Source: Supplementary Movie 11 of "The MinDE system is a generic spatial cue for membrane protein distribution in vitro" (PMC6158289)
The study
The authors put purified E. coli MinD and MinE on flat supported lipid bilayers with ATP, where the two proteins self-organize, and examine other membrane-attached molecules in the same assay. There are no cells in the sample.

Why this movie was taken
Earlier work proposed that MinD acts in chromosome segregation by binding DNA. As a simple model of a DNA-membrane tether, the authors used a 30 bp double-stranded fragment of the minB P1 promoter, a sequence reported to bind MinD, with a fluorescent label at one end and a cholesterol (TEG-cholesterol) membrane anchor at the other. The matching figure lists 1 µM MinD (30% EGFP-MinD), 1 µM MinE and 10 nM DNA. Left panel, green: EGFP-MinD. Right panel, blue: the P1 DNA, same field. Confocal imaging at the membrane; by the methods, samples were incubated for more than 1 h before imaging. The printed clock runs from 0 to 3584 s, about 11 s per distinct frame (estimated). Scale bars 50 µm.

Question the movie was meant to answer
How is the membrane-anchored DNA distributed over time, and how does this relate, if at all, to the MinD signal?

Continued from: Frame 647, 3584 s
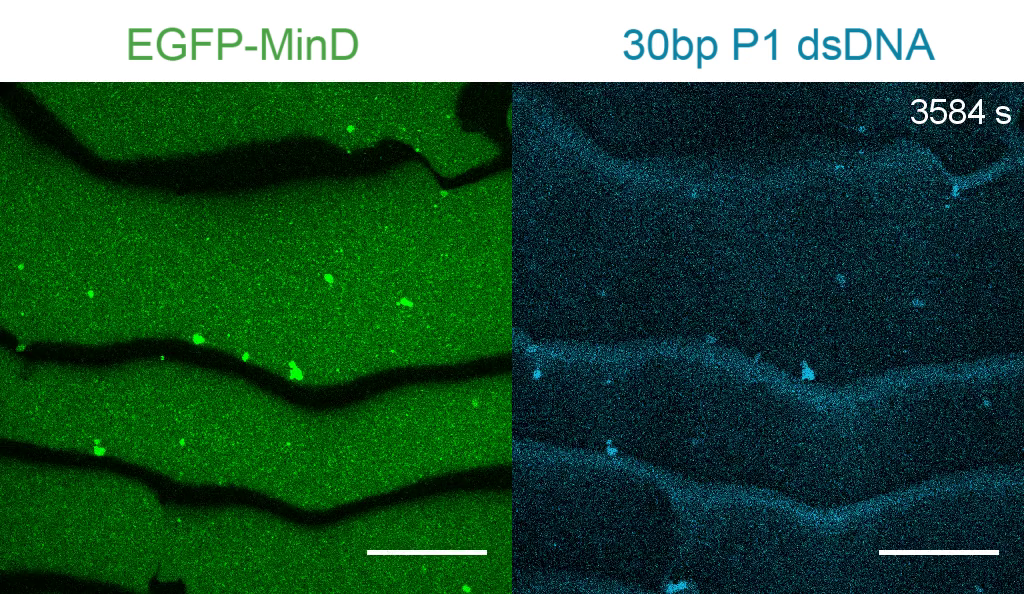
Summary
MinD with ATP binds the bilayer cooperatively. MinE triggers hydrolysis and release, and MinD must exchange nucleotide before rebinding. That cycle, known from other work, explains the travelling waves here: MinD-poor gaps with a sharp shedding edge and a graded refilling edge, mostly moving at 0.3–0.9 µm/s with a field-wide median of 0.5–0.6 µm/s throughout. Short hooked gaps at 0–122 s broke, joined and refilled. Longer, smoother gaps dominated by 754 s, some hooks and branches returned by 1364 s, a spiral-like source ran at lower right around 1830–2550 s, and bands swept mostly upward from 3162 to 3584 s. The net trend was coarsening: free gap ends in the field fell from nearly 30 to about 4. Each patch of membrane saw about 28–30 gaps in 3584 s, one per roughly 117–128 s, so ATP never visibly became limiting.

The P1 DNA, held by its own cholesterol anchor, was repeatedly depleted under dense MinD and enriched about 1.5-fold in gaps. It appeared within one 11 s frame beside existing gaps, lagged further inside broad new ones, and drained slowly under returned MinD. MinD signal declined by about 30%. DNA signal first rose by about a quarter over roughly 450 s, then fell below its starting level; added DNA or focus could explain the rise, and bleaching the fall.

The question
The movie answers the distribution question clearly. The DNA forms moving bands anticorrelated with MinD from 0 to 3584 s; the 0, 88, 754 and 2541 s frames show this best. MinD does not measurably gather DNA beneath itself, as a DNA-binding tether should.

The mechanism is only partly answered. DNA lags in emptied patches (55, 754 s) and remains under new cover (122, 1364 s), favouring gradual lateral exclusion by dense MinD over dye dimming or rapid exchange with solution. The spiral adds net transport: over whole cycles, DNA inside it fell to about three quarters of the field mean while the membrane below and left of it gained up to 30%, and this reversed once the spiral was gone. A review of Min patterning describes dense MinD as a propagating steric barrier that biases diffusion of membrane-attached molecules, and reports large-scale gradients for lipid-anchored streptavidin (PMC6803595).

This movie has no unrelated-sequence or MinD-free control, but companion movies help. A membrane-bound 300 bp DNA looks uniform before MinD covers the bilayer and then becomes anticorrelated, more weakly, and an mCherry protein with its own membrane anchor is likewise displaced, so exclusion needs no special property of P1. The work that proposed tethering found MinD–DNA binding not to be sequence specific (PMC3792344). Weak binding overridden by exclusion remains possible, and none of this shows what MinD does to chromosomes in cells.

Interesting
1. Period and speed both stay nearly constant while the pattern changes from hooks to spiral to bands. Kymograph traces look nearly vertical around 600–1200 s mainly because oblique fronts and patchwise release crossed that line; the field-wide front-normal speed hardly changed. Local MinD–MinE chemistry probably sets both. Confidence is good for the constancy, low for the cause. Varying MinE while measuring both would test it.

2. DNA stripes outlast the gaps, notably where MinD fronts converge (754, 1364 s), and the spiral empties its interior of DNA. MinD probably sweeps anchored molecules along the waves and into seams. The lag and the depletion are well supported; steric pushing is less so. FRAP or single-molecule tracking of the DNA, with anchors of different mobility and bulk, would test it.

3. Immobile puncta carrying MinD and often DNA grow from about 1650 s, and the largest distorted a passing gap around 3107–3151 s. MinD on them falls with each gap while DNA stays, so they may be membrane-rich deposits on which the Min cycle continues. Confidence is low on composition. A lipid dye, labelled MinE and a DNA-free sample would help.

